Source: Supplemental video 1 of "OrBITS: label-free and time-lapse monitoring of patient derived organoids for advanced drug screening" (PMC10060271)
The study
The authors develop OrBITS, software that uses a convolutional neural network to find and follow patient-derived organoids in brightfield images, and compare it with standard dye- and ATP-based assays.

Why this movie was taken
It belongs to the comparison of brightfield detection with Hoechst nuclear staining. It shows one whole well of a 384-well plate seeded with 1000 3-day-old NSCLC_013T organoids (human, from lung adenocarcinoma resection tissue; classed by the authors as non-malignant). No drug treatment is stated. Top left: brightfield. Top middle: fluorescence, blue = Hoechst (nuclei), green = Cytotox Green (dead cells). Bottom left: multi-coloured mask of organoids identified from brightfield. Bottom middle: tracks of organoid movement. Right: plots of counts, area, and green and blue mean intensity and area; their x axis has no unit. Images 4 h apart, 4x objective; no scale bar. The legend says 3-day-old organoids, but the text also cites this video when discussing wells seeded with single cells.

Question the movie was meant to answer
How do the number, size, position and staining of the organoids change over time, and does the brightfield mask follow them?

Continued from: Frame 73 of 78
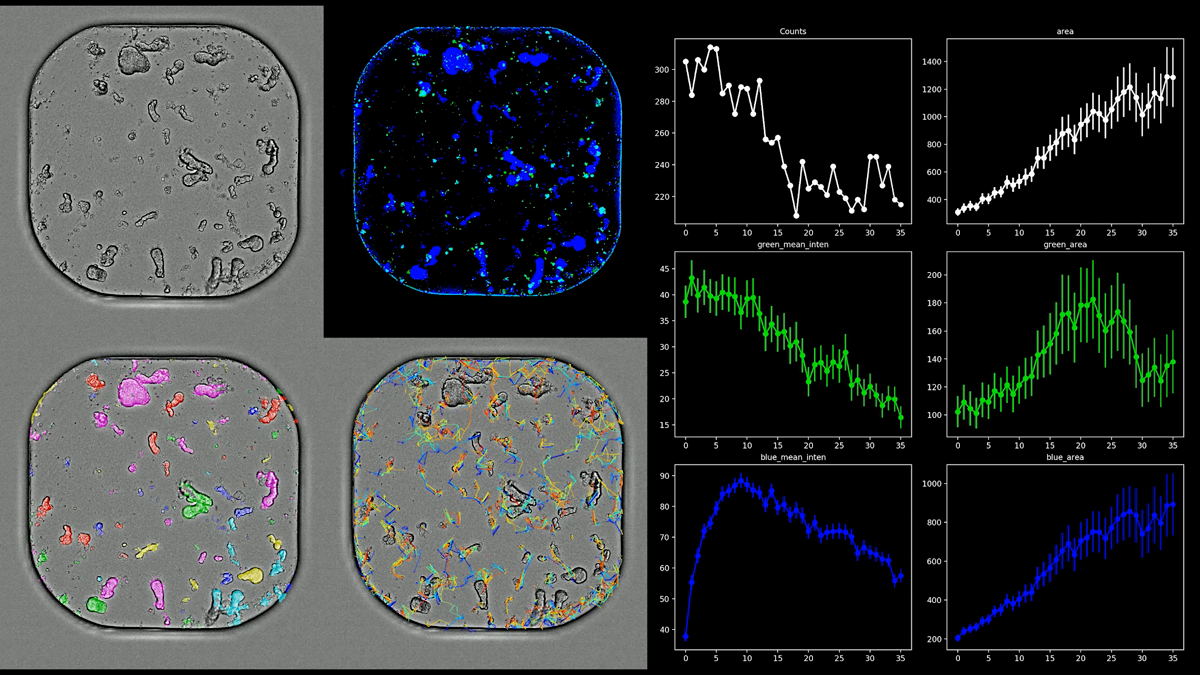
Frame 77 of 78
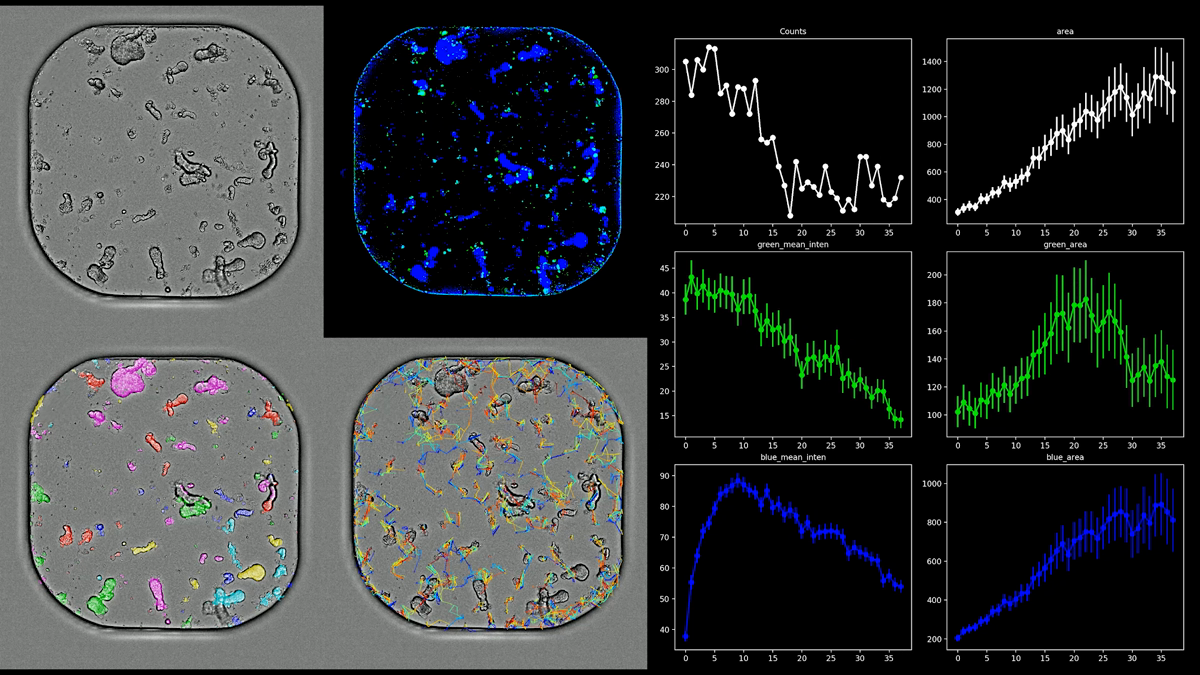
The epithelial structures add no net area over these last two plotted points, but their assemblies keep shifting and turning. The two rod-like organoids at the wall beyond the rounded second-corner organoid pivot from side by side to a V and finally cross, with a rounded lobe projecting to one side. Part of this cross lies outside the mask, as does one arm of the central assembly, although Hoechst marks both. The mask therefore under-covers stacked or defocused tissue.

The largest organoid presses closer to the wall and its attached neighbours and remains bulged, so its lopsided shape is lasting, whether from folding, uneven growth or an incorporated neighbour. Such turning and travel fit organoids that move by their own traction; contraction or lumen swelling may contribute.

Mean area falls from about 1,285 to 1,180 while counts rise from 215 to 232, leaving their product flat: re-splitting, not tissue loss. Total Hoechst and Cytotox Green areas also barely move.

Across the plotted series, about 148 h if each point is one image, count times mean area nearly triples while total Cytotox Green area ends close to its start. Established epithelium therefore expanded mostly without widespread new death, though fading dye could hide some.

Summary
Epithelial cells, probably normal airway cells, divide, adhere and polarise into compact balls or hollow cysts, and these structures can enlarge by division or lumen filling. Times below assume each plotted point is one image, 4 h apart; the plots trail the images by one time point. At the start, tiny bodies were sparse and many carried Cytotox Green, so some cells had already died. Hoechst intensity rose until about 36 h, probably as dye entered intact cells, then declined. Count times mean area roughly doubled by 60 h, then grew more slowly with pauses, ending nearly threefold higher at 148 h with little net gain after about 112 h. From about 50 h, neighbours increasingly met and formed lobed assemblies, probably held by cell adhesion. Later, several organoids travelled and turned while many dead bodies stayed in place, which suggests active motility more than matrix slippage. Total Cytotox Green area rose by roughly a third by about 88 h, then returned near its start, so moderate death may have accompanied growth, with no lasting accumulation of stained material.

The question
Partly answered. Counts fall from about 305 to 232 while mean area rises from about 310 to 1,180, combining growth with grouping (frames 1, 21, 51, 77). Positions change too: the largest organoid moves nearly a fifth of the well's width toward the wall after frame 51. Hoechst area rises alongside brightfield area; Cytotox Green intensity falls from about 39 to 14. The mask follows large organoids well, covering about 93 to 99% of the larger Hoechst-positive bodies in sampled frames from 7 onward, and mostly ignores the fibre-like lines in frame 51. It is less reliable for touching, stacked or small bodies: counts jump abruptly (frame 65), assemblies are grouped (frames 65, 77), and limbs visible in Hoechst go unmasked (frames 73, 77). About a third of the Cytotox-positive area lies outside the mask, so plotted totals may miss some dead material. Angular tracks mix real travel with probable linking errors. Without manual tracing or independent Hoechst segmentation, accuracy cannot be fully measured, and Hoechst area may have been taken inside the mask.

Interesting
1. Growth is unequal. A few organoids enlarge greatly while many bodies stay tiny, and the area error bars widen. Small bodies could be debris, arrested cells or differentiated cells; progenitors may drive the large ones. Unequal growth is fairly certain, its cause is not. Clonal barcoding with EdU and basal-cell (p63) staining would test it.

2. Organoids travel, pivot and join. The largest moves about a tenth of the well's width in 24 h (frames 53 to 65), roughly 14 µm/h if the well is about 3.3 mm wide, similar to the 10 to 20 µm/h of migrating chick intestinal organoids (PMC6514079). Spots beside the central assembly stay put as it opens over about 12 h, so active motility is my moderate-confidence guess; spots stuck to the plate would not report matrix movement. Contact is clear; epithelial fusion is unproven. Mixed-colour membrane-labelled organoids, confocal imaging, beads in the matrix and ROCK or myosin inhibition would separate fusion, traction and passive movement.

3. Total Cytotox Green area rises, then falls while tissue persists. Dead cells could be shed, degraded or engulfed by neighbours, or the dye could simply fade; small missed bodies also matter. Confidence in clearance is low. Fresh dye at the end, caspase imaging and tracking of labelled dead cells would distinguish these.

